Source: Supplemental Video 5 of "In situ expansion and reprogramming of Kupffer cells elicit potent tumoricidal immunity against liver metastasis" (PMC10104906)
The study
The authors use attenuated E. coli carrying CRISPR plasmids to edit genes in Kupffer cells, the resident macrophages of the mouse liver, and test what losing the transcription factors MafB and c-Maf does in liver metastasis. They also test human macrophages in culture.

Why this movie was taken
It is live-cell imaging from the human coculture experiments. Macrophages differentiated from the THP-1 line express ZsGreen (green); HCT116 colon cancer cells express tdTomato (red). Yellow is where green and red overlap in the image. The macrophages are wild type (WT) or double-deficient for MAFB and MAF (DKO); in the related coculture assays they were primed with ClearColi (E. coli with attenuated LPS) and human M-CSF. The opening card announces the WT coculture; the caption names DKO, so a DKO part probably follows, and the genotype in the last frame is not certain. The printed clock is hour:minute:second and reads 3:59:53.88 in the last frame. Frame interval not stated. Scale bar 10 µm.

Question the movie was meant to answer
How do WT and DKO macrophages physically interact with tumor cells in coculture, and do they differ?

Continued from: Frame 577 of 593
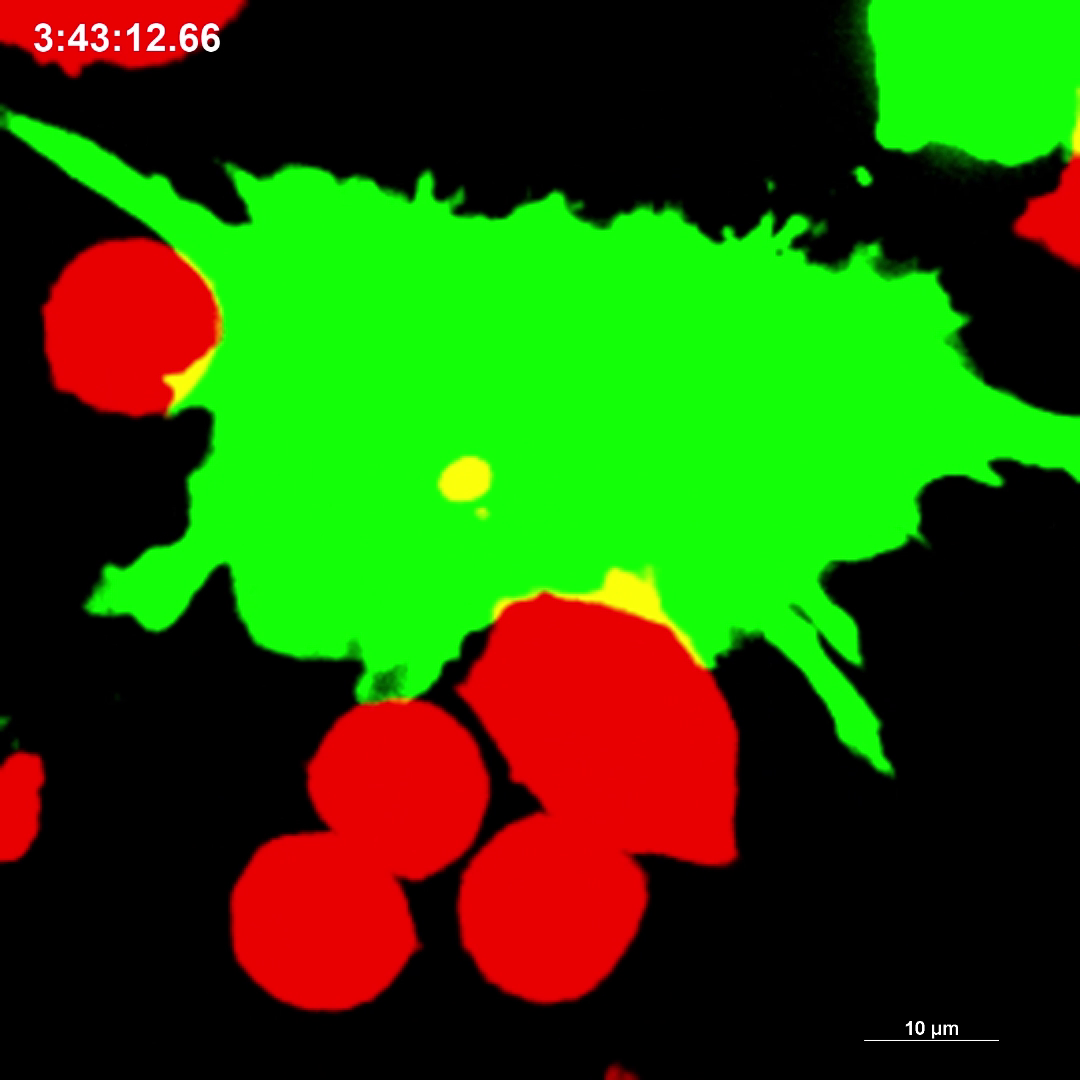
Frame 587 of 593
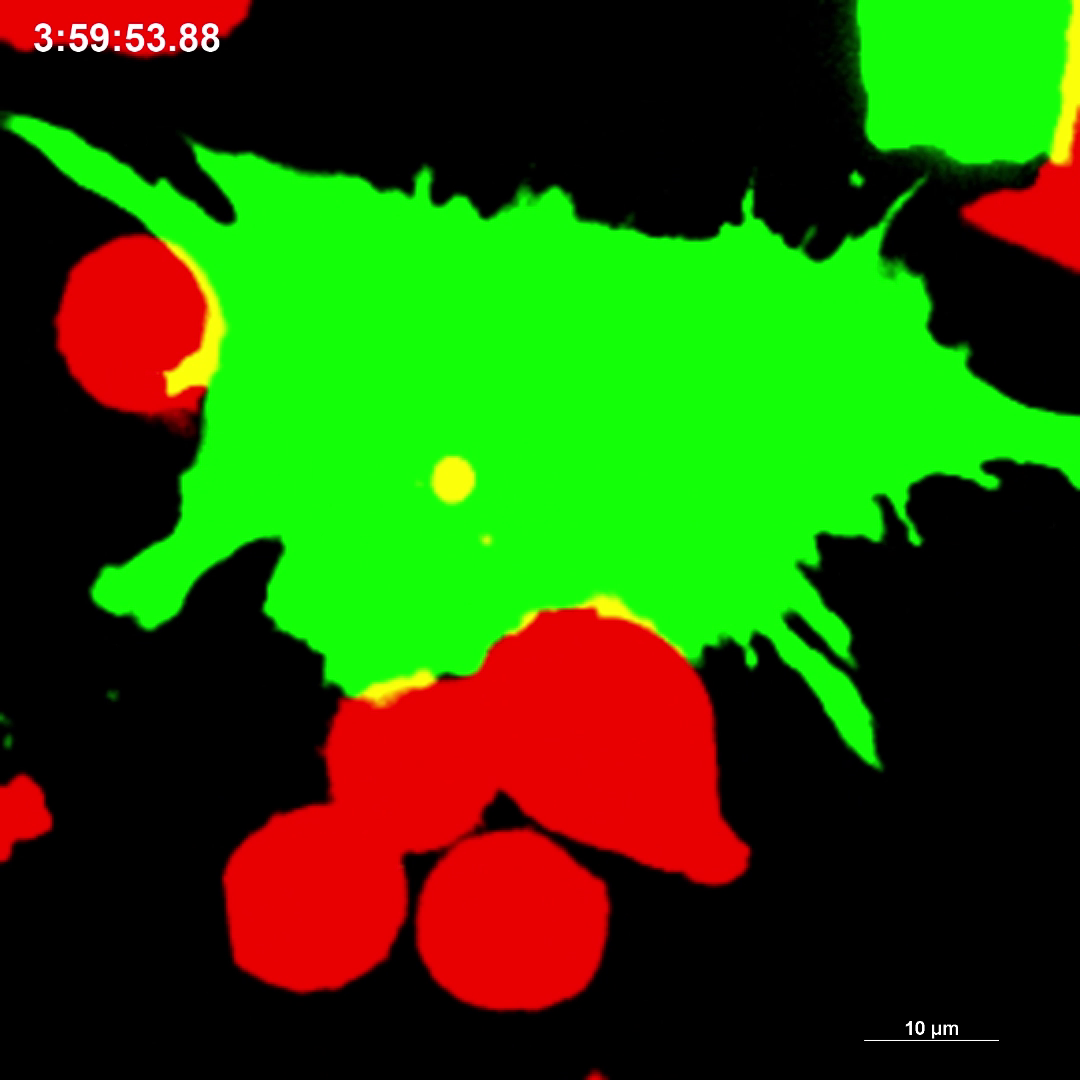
The DKO macrophage ends the four hours holding tumor cell material but no whole cell. The tdTomato fragment has rounded from about 4 by 3.4 µm to a 3.3 µm disc and shifted about 1 µm, still within the ZsGreen outline an hour after it last parted from the tumor cell. The smaller speck, under 1 µm, also persists and now lies about 2 µm farther from the fragment. Both fit phagosomes, though membrane-sealed fragments lying over or under the cell would also round up.

Not every knob is nibbled off: the 3 µm projection that the spread tumor cell pushed into the macrophage has shrunk to a thin rim without leaving a similar-sized fragment behind. Meanwhile, one of the two probable daughter cells flattens against both the macrophage and the spread cell, widening its contact. The tumor cells are probably adhering to one another, since their shared label hides boundaries and cannot show fusion.

Overlap also grows at two other contacts, one with the round cell beside the long process and one with the neighbouring macrophage, but neither tumor cell is enclosed. Across this pair of recordings, only the DKO macrophage retained a fragment; one field each, with unequal tumor cell supply, cannot establish a genotype effect.

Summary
Macrophages test neighbours with actin-driven protrusions, and contact becomes engulfment only if a cup closes around the target. The wild-type macrophage began without visible tumor cells, spread about 1.75-fold by 0:51, when it reached an HCT116 cell, and about 2.5-fold by the end of its recording at 3:04. It had let go of the first cell by 1:04; a second was touching it by 2:47 and still at 3:04. No cup formed.

The DKO macrophage also began without visible tumor cells. It met several, some only briefly, while one stayed against a long process from 1:03 to 3:59. By 1:28 it lined about 60% of one cell's outline, but by 1:41 only about 40%. At 1:54 a 3.4 µm tdTomato body lay at its edge, apart from that cell in this plane; a similar body was joined to the cell by a neck at 2:20 and parted from it by 2:53. It stayed within the macrophage outline to 3:59, with a submicrometre speck from 3:43. This suggests trogocytosis without proving it. The tumor cell survived and spread. No whole tumor cell was engulfed.

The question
Partly. The movie shows how contacts look, but does not establish a genotype difference. The wild-type macrophage made limited, edge-on contacts (frames 199 and 267). The DKO macrophage made several broader ones, partly wrapped one cell (frame 501) and kept a fragment (frames 577 and 587). This agrees with greater tumor cell engagement without MAFB and MAF, and with the authors' description of nibbling. However, each genotype has one field, more tumor cells reached the DKO macrophage, the wild-type recording is almost an hour shorter, and the ZsGreen-positive area was already larger in the DKO field at clock zero (frame 433), possibly from more than one cell. Saturated two-dimensional signal cannot separate internalised from overlying material. Replicate fields with matched tumor cell density and z-stacks are needed.

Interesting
1. Trogocytosis-like nibbling. The macrophage kept a tumor-derived body of 3 to 4 µm while its neighbour lived on, which could transfer antigen without killing the donor. Macrophages nibbling antibody-coated B cells take up submicrometre puncta (PMC3022012), so this piece is large. Antibody-coated target cells with low cortical tension are nibbled more than swallowed (PMC12716991); tension is not reported here. Separation at 2:53 is clear; whether the piece grew from that cell or was loose debris that docked is not, and internalisation is only likely. Z-stacks at shorter intervals with a pH-sensitive tumor label and LAMP1 would test it, and actin inhibition would test whether the macrophage pinches the piece off.

2. Reversible wrapping. The partial cup at 1:28 had retreated by 1:41; one flank regrew at 1:54 and was gone by 2:06. CD47–SIRPα signalling may have stalled it, or the cell was too large or had merely slid over the macrophage. The retreat is clear; the cause is a guess. CD47 blockade with F-actin imaging would show whether such cups then close.

3. Tumor cells persisting beside the macrophage. A 17 µm cell, rounded from a spread shape, was replaced by two of about 13 µm between 3:26 and 3:43, probably a division, and one of the pair then flattened against the macrophage. Clustering could shield cells from engulfment or reflect ordinary epithelial adhesion. Division is likely, shielding speculative. H2B and E-cadherin reporters, comparing uptake of single and clustered cells, would test both.

